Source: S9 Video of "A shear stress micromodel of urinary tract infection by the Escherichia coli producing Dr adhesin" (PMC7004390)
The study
The authors pass suspensions of E. coli through a parallel plate flow chamber over human T24 bladder cells or collagen, and test how flow and the surface of the cell layer affect bacterial adherence. Dr fimbriae are surface adhesins that bind the host receptor DAF.

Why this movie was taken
It compares bacteria with and without Dr fimbriae on overgrown T24 layers that have budding cells, at two shear stresses. Left panels (A, C): Dr- bacteria (AAEC191/Dr-stop/GFP, no fimbriae). Right panels (B, D): Dr+ bacteria (AAEC191/Dr/GFP). Top: 0.42 pN/µm²; bottom: 1.15 pN/µm². Bacteria express GFP (green); the exposure is set so that floating bacteria blur out and surface-bound ones appear as bright spots. The T24 layer is the dim background. Inverted fluorescence microscope, 10x objective, 25°C. The entire 20 min experiments are shown, accelerated 20-fold; no clock is printed and flow direction is not marked. Scale bars 50 µm.

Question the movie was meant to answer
Do structural irregularities of the cell layer influence bacterial accumulation under elevated shear stress, and does this depend on Dr fimbriae?

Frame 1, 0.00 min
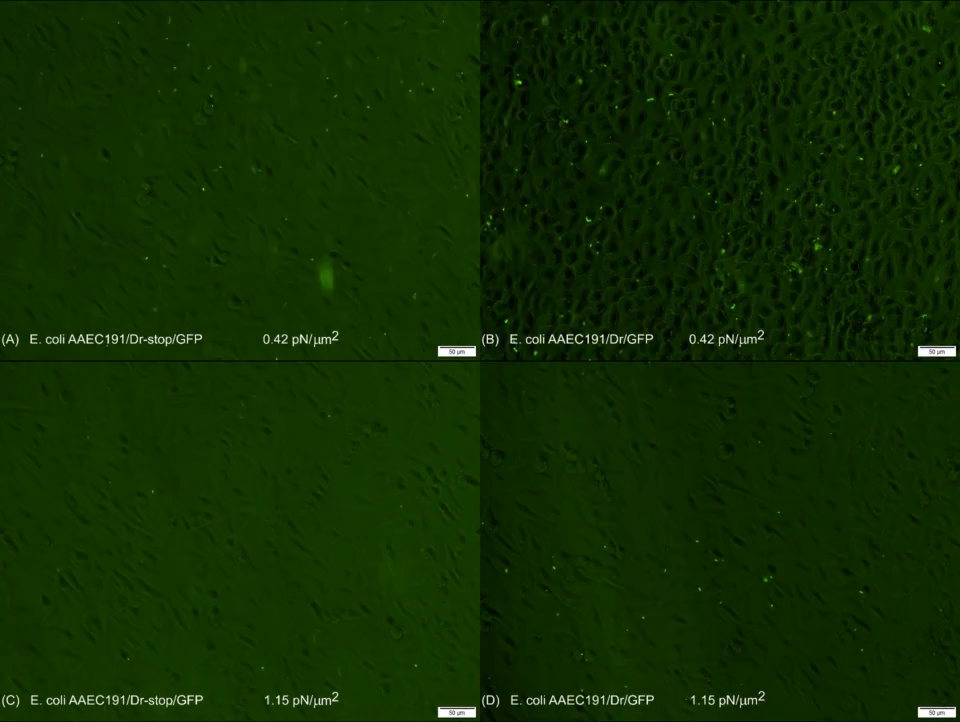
T24 bladder cells here form an overgrown layer, with some cells budding above it, while fluid carries E. coli across. A bacterium stays only if its bonds and shelter outweigh drag. Dr fimbriae supply those bonds by binding DAF, a GPI-anchored complement regulator on epithelial cells; the Dr-stop strain lacks fimbriae, so anything it leaves behind reflects nonspecific sticking or trapping. Raising shear from 0.42 to 1.15 pN/µm² shortens contact time and pulls harder on each bond. A raised cell should disturb flow locally, probably creating slower pockets where bacteria linger, and the experiment asks whether such sites collect bacteria only when fimbriae are present.

At the start the GFP bacteria are sparse, and the layers carry few large clusters. Dr+ bacteria at low shear are already the most numerous, as scattered spots and a few small clumps, while Dr+ at high shear shows perhaps two dozen. Dr- bacteria are fewer and fainter at low shear, and at high shear there are about a dozen. The layers are not matched: T24 cells under Dr+ at low shear are packed as cobblestones with strong relief. The other three layers are flatter sheets of elongated cells, carrying scattered rounded cells, single or in small groups, which are probably the budding cells. The early Dr+ lead therefore cannot be credited to fimbriae alone.

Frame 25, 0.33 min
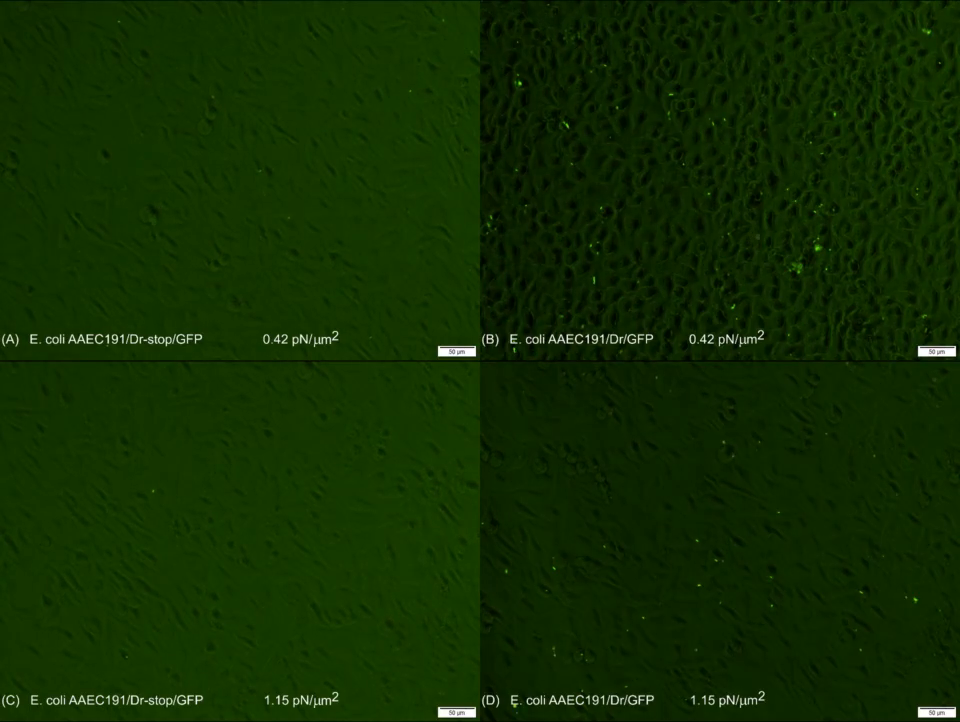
The bacterial population is being sorted into cells that hold on and cells that were only resting near the surface. Most of the scattered Dr- bacteria at low shear vanish together within the first several seconds, and loose single Dr+ bacteria thin out over the low-shear layer at the same time. This synchrony suggests that flow was starting or ramping up and swept away settled, unbonded cells. An out-of-focus clump drifts over the Dr- layer just beforehand, showing that fluid was already moving. Many of the initial spots, especially Dr-, were therefore probably not adherent as such.

Dr+ bacteria resist this clearance better: most spots at high shear stay in place and a few new ones appear, consistent with fimbriae-DAF bonds bearing the drag. Small Dr+ clumps persist at low shear, with two neighbouring groups becoming more conspicuous. Dr- at high shear keeps essentially one obvious spot. Clear build-up around budding cells is not yet visible.

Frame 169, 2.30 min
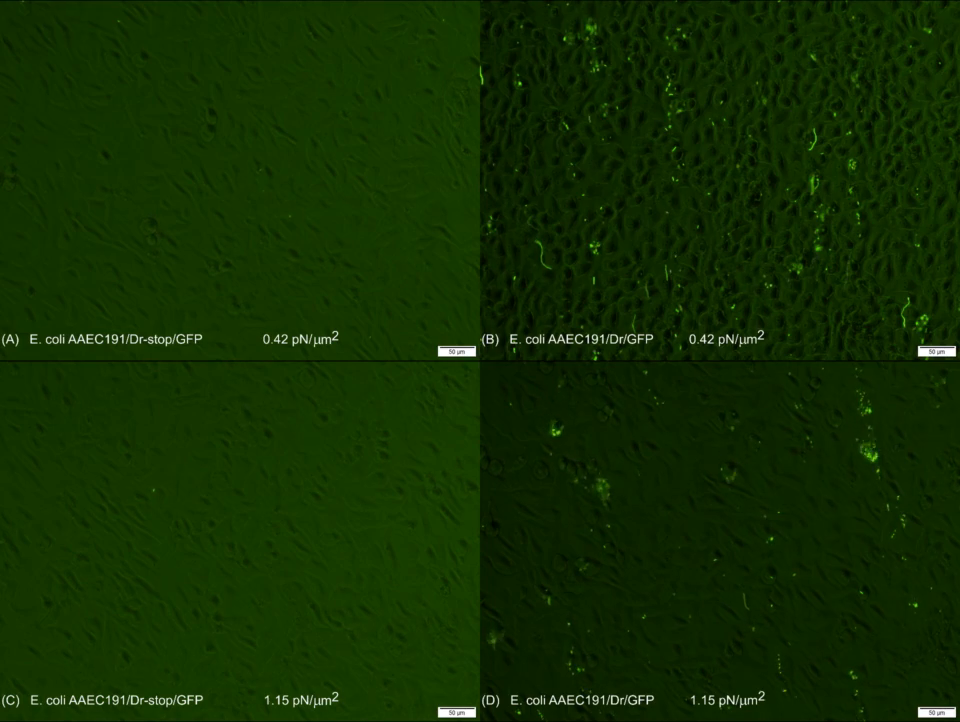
Dr+ bacteria now build up at both shears, in localized groups, while the fimbria-less layers stay almost bare (Dr- at high shear keeps its single lasting spot). New bacteria must be arriving from the fluid, since E. coli at 25°C cannot divide appreciably in two minutes. Little changes until about 1 min, then capture speeds up, perhaps as a denser suspension reaches the field.

At high shear, the raised T24 cells collect the bacteria. The downstream end of a chain of budding cells becomes coated between about 1.4 and 2.2 min, consistent with capture in slower fluid by fimbriae-DAF bonds. These cells are not firmly held themselves: one rounded T24 cell slips roughly 20 µm while carrying only a few bacteria. Two bright, cell-sized clusters also enter and creep the same way, which sets the flow direction; they are probably loosened T24 cells already coated upstream.

At low shear, Dr+ bacteria line up in rows along the flow axis, some running past rounded cells. In the study's close-up of a budding cell at this shear (S10 Video), bacteria bind the cell and then the layer downstream of it, so these rows are probably such wakes. Long filaments, probably undivided bacteria, also anchor and hold.

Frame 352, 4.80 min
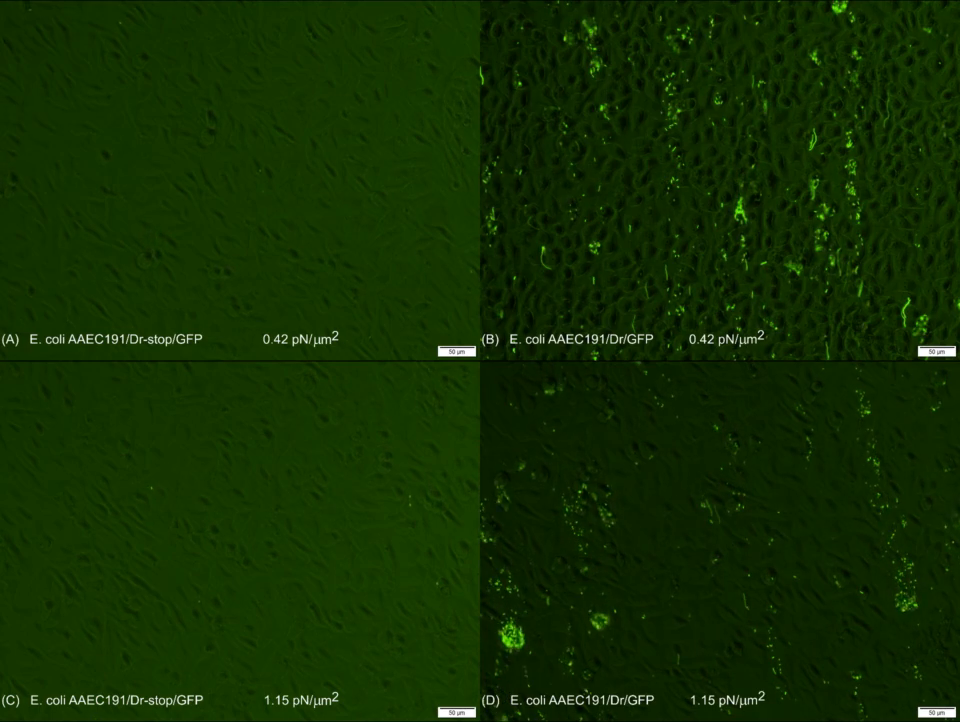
Dr+ bacteria at high shear are now being planted on the T24 layer by rolling carriers. Three bright, cell-sized bodies, one newly arrived after about 3.5 min, creep downstream and leave dotted trails of bacteria that stay put behind them. One covers about 200 µm in 2.5 min, far slower than fluid at that height should move, so something brakes it.

The carriers are best read as loosened T24 cells wearing a coat of bacteria. A budding cell coated earlier slides off its chain, and another rounded T24 cell creeps tens of micrometres with only a few bacteria on it, so the host cell body is visible beneath. In S11 Video of the same study, at this shear, a detached T24 cell is swept away in seconds without fimbriated bacteria but rolls slowly with them, so fimbriae-DAF bonds probably supply much of the brake. On the Dr- layer at low shear, however, a bare T24 pair also creeps about 30 µm, so T24 adhesion contributes.

At low shear, Dr+ rows fill in, and a clump is assembled mid-field from successive small groups arriving beside a raised cell between about 2.4 and 3.6 min, then holds. Dr- layers still retain almost nothing, so neither relief nor flow alone suffices.

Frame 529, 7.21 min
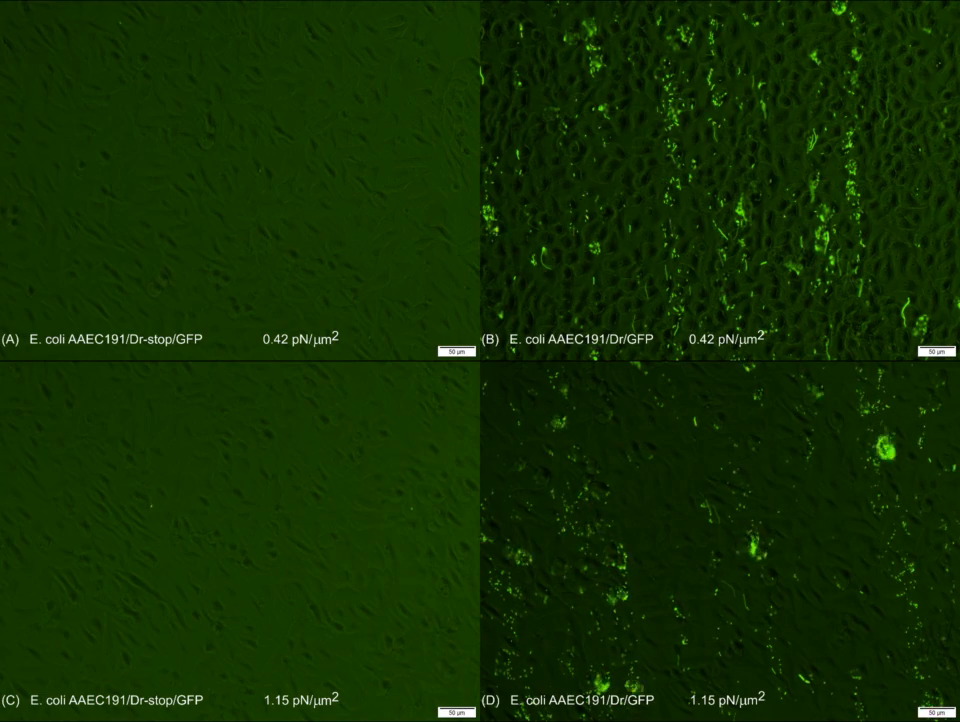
Dr+ bacteria at high shear are now turning resident T24 cells into new carriers. A raised cell that had been gathering bacteria in place for minutes lets go at about 5.3 min, brightens as its coat grows or turns into view, and rolls downstream. It hesitates for tens of seconds, then advances about 65 µm in the last 24 s, passing over a slower, sparsely coated T24 cell and leaving bacteria there. Drag on a budding cell that bacteria have enlarged is probably what loosens it, though its own hold may simply have been failing.

Other carriers come from upstream. Those seen earlier in the lower part of this field creep out of view, and one newcomer crosses most of the field in about 80 s, at up to 7 µm/s. Such stop-and-go fits clusters of fimbriae-DAF bonds failing together, but collisions with raised T24 cells clearly slow carriers too. The newest bright carrier follows an older trail, so local flow or relief probably steers them.

At low shear, Dr+ rows densify without large carriers passing, so single bacteria are probably being captured from the fluid. Dr- stays bare at low shear, where the bare T24 pair keeps creeping, and loses some of its few spots at high shear.

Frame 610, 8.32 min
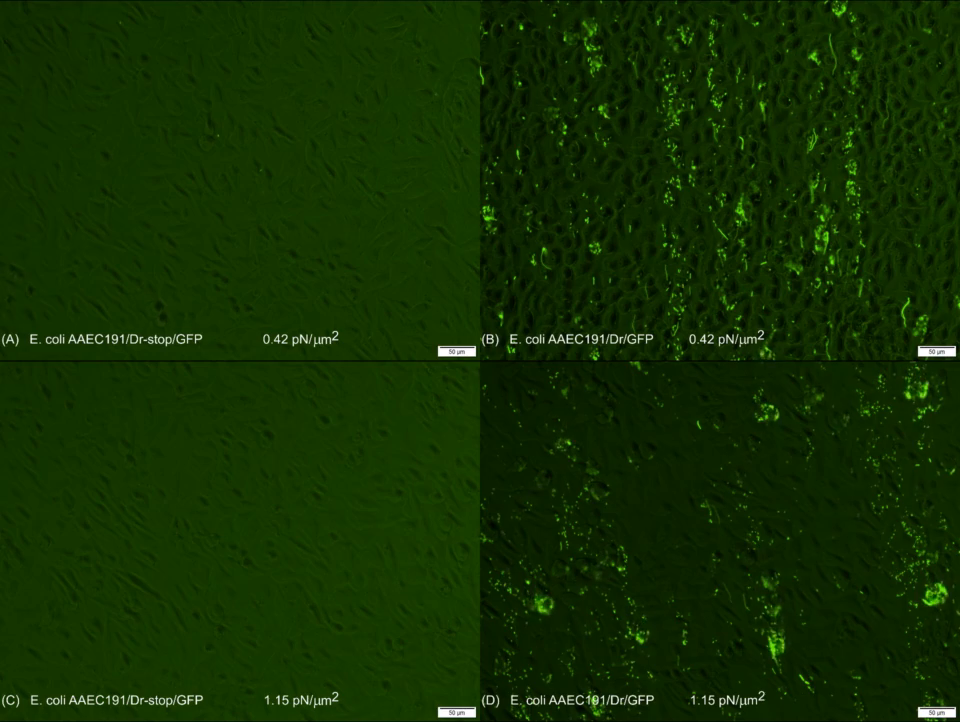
Dr+ carriers at high shear stay in contact even when they lurch forward. The bright leading carrier runs at about 6-7 µm/s for the first 15 s or so, then slows to roughly 1-2 µm/s. At 1.15 pN/µm², fluid a few micrometres above the layer should move at several mm/s, so even the fast phase is heavily braked, probably by fimbriae-DAF bonds forming and failing in turn, with a share from the T24 cell's own adhesion. Its bright patches change shape as it moves, consistent with tumbling, and it veers about 60 µm sideways, probably steered by T24 relief. The carrier that left the layer near 5.3 min advances about 130 µm, stretching out and leaving bacteria in its wake. Two more enter from upstream, while others creep alongside. The dotted trails left behind persist, so carriers keep seeding the layer.

Dr+ at low shear keeps gaining bacteria slowly, about a tenth more covered area, as rows and clumps fill in without rearranging, and a long filament becomes anchored near the upstream edge. Dr- at high shear loses its last clear spots by about 8 min, and low shear shows only a few faint, brief visitors, so nonspecific holding is not cumulative.

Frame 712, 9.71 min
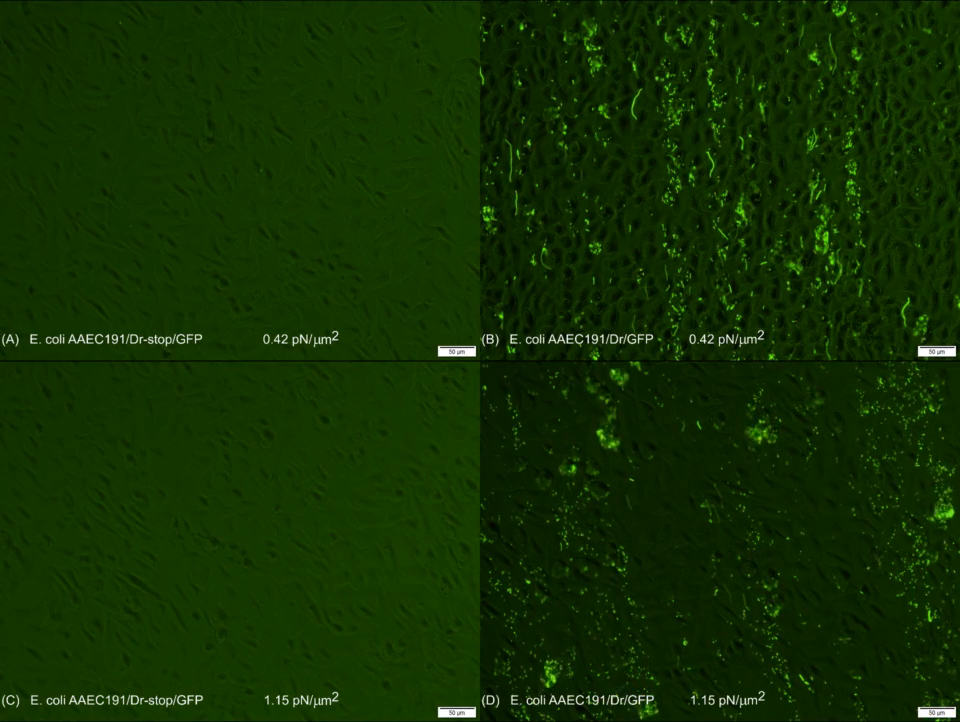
Dr+ carriers at high shear keep turning over while the bacteria they shed stay put. The two bright leaders roll out downstream and new carriers enter upstream. Most creep at 1-2 µm/s, but one enters beside a slower neighbour, stretches out at roughly 3-4 µm/s and is gone within the next 14 s. The layer it crossed is left more densely dotted, so it either lost its bacteria to T24 cells or tore free, perhaps both.

Carriers also obstruct one another. A newcomer at about 3 µm/s runs into a coated body that entered some two minutes earlier and is creeping at about 0.5 µm/s, and it slows sharply beside it. Contact between two bacteria-coated T24 cells, or bacteria on one binding DAF on the other, would explain the braking. This is a meeting of two moving bodies, not capture by a fixed deposit.

At low shear, several more long Dr+ filaments become anchored and hold, roughly aligned with flow; their length probably allows many simultaneous fimbriae-DAF bonds. The rows thicken slowly in place. Dr- layers remain essentially bare, so T24 surface relief still gathers no bacteria without fimbriae.

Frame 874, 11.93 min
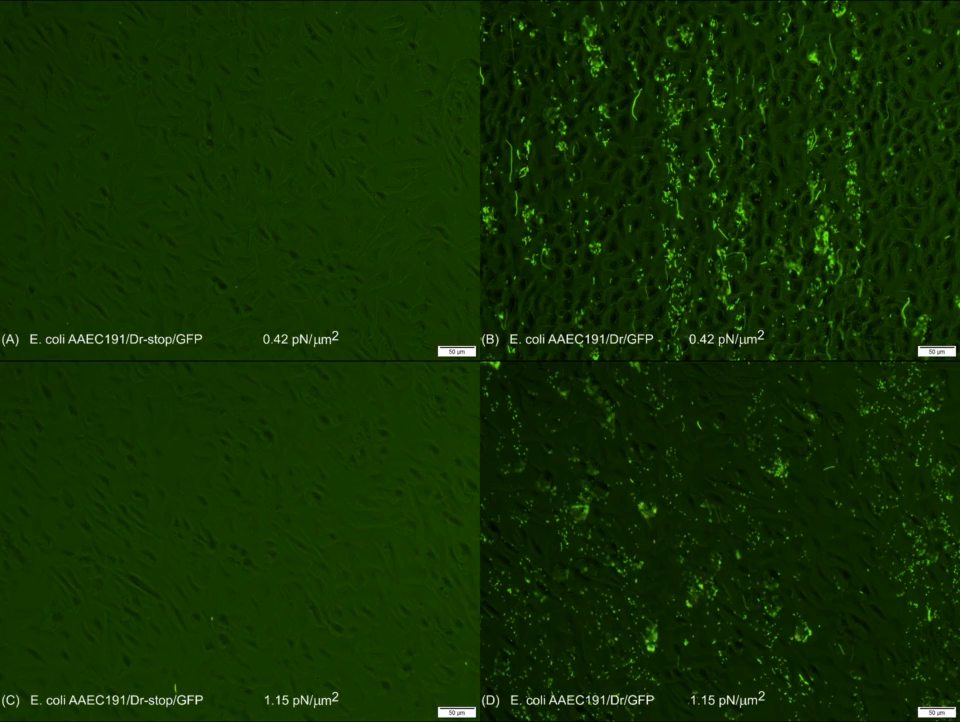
At high shear, Dr+ carriers keep braking and releasing, and each passage leaves more bacteria bound to the T24 layer. The bright leader runs about 140 µm in 22 s, then creeps below 1 µm/s for over a minute before speeding up again, probably as fimbriae-DAF bonds build up and then fail, or as it clears raised cells. Its neighbour instead holds a steady 1 µm/s or so, so braking differs between carriers, perhaps with bacterial coverage or local relief.

The two coated bodies that met earlier now separate. The newcomer works its way past the slower one by about 10.3 min, creeps just downstream of it for another half minute or more, then pulls away at up to 5 µm/s. The older body stays nearly stalled. It therefore delayed the newcomer for a minute or two without holding it. Single Dr+ bacteria now dot the upstream half more densely, while the older trails persist.

At low shear, Dr+ rows thicken modestly and filaments hold. On Dr- layers a few isolated spots appear, one at high shear lasting over a minute; none forms a cluster.

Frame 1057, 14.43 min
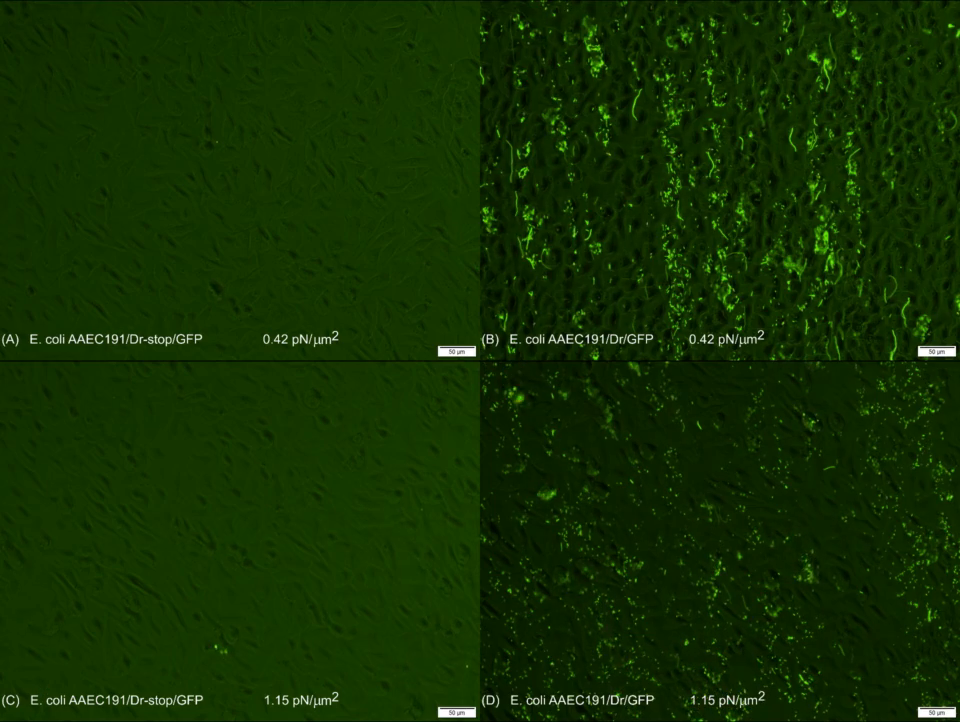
At high shear the Dr+ carriers in mid-field mostly let go and roll out, while the bacteria they seeded stay behind. The leading upstream body speeds up from about 1 to 4 µm/s over 100 s before leaving. A nearly stalled mid-field body also moves off, passing a line of bacteria that thickens and then stays. One carrier instead creeps about 140 µm at a steady 1 µm/s or so and grows fainter, probably as it sheds bacteria. Supply is uneven: one large newcomer creeps for half a minute, then vanishes within about 2 s, so it probably tore free. With fewer carriers the number of bound bacteria levels off, which suggests that carriers supplied much of the earlier gain.

At low shear, more Dr+ filaments anchor, a bright filamentous clump lodges upstream, and the rows go on thickening.

On Dr- at high shear, a budding T24 cell gathers one to four bacteria at its edge from about 12 min, exchanging members and creeping along with the cell. A filament over 20 µm long stays only about 10 s. Relief can thus hold a few bacteria without fimbriae, but length alone does not.

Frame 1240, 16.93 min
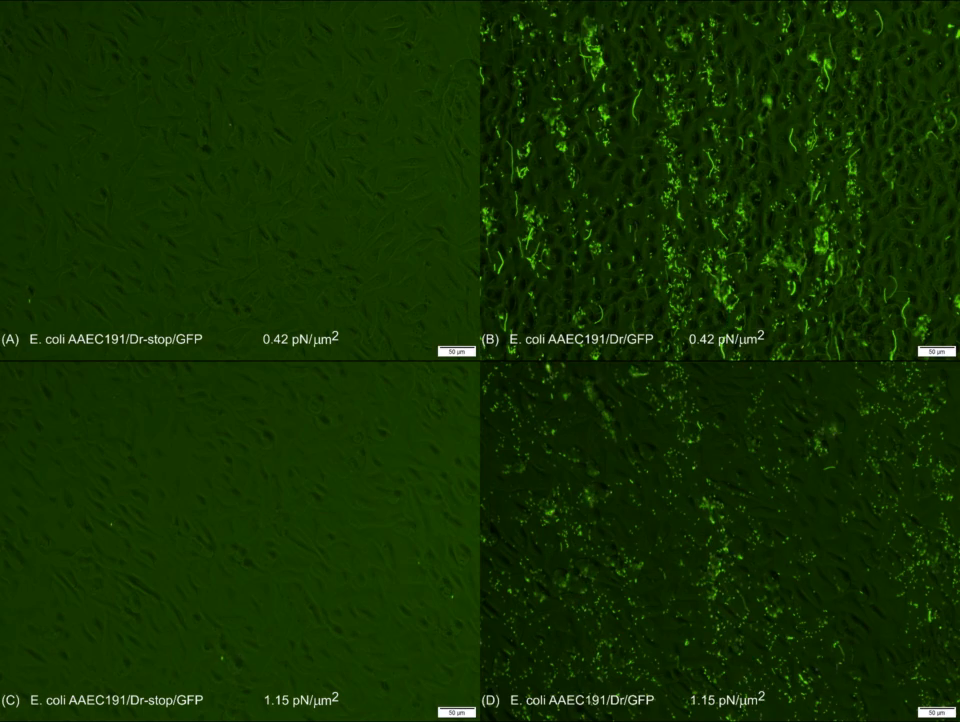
At high shear, Dr+ carriers race through and leave the T24 layer more heavily seeded, while the carriers themselves do not stay. One bright, ring-shaped body enters around 15.3 min, rolls at about 3 µm/s, jumps to roughly 8 µm/s, slows again and is gone by 16.9 min. A dotted column of bacteria now marks much of its route and persists, and bound bacteria increase again after the earlier lull. Its speed-up and slowing again fit fimbriae-DAF bonds failing together and then re-forming. A second newcomer covers nearly 300 µm in 25 s, about 12 µm/s, overtakes a slower carrier and leaves, whereas two others creep at about 2 µm/s. By the end no bright carrier remains in mid-field, so most of what is seen is genuinely anchored.

Low-shear Dr+ rows keep filling in; one new clump brightens between them from about 15.6 min, growing in place.

The Dr- group beside the budding cell at high shear falls to two bacteria within about half a minute and to one by 16 min, which drifts slowly downstream. Other Dr- spots remain isolated and faint, supporting weak, nonspecific holding.

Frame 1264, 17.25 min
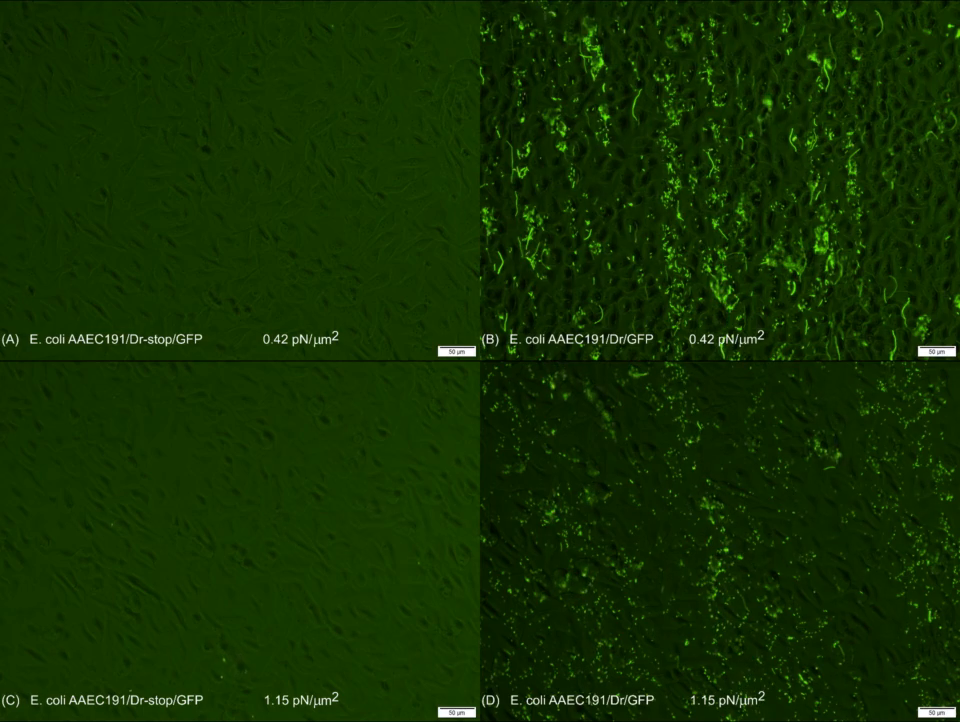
At both shears, the Dr+ population is now mostly firmly anchored, and these 19 s change little. At high shear no large carrier crosses mid-field, yet the dotted trails and groups that earlier carriers left on the T24 layer keep their pattern. The deposits therefore do not need fresh delivery to persist over this time, consistent with each bacterium being held by many fimbriae-DAF bonds. Two small carriers still move: one near the upstream edge creeps about 10-20 µm, and a dim one slides some 35 µm past a bacteria-coated group that stays in place, close to 2 µm/s and so within the usual range.

At low shear, Dr+ rows, clumps and filaments hold; one filament in the downstream-running rows changes shape slightly, probably because part of it is tethered while the rest yields to flow.

Dr- bacteria keep turning over: at low shear both isolated spots are gone and a new one has settled elsewhere, and at high shear one is lost while one or two faint ones appear. Their short stays again suggest weak, nonspecific contact.

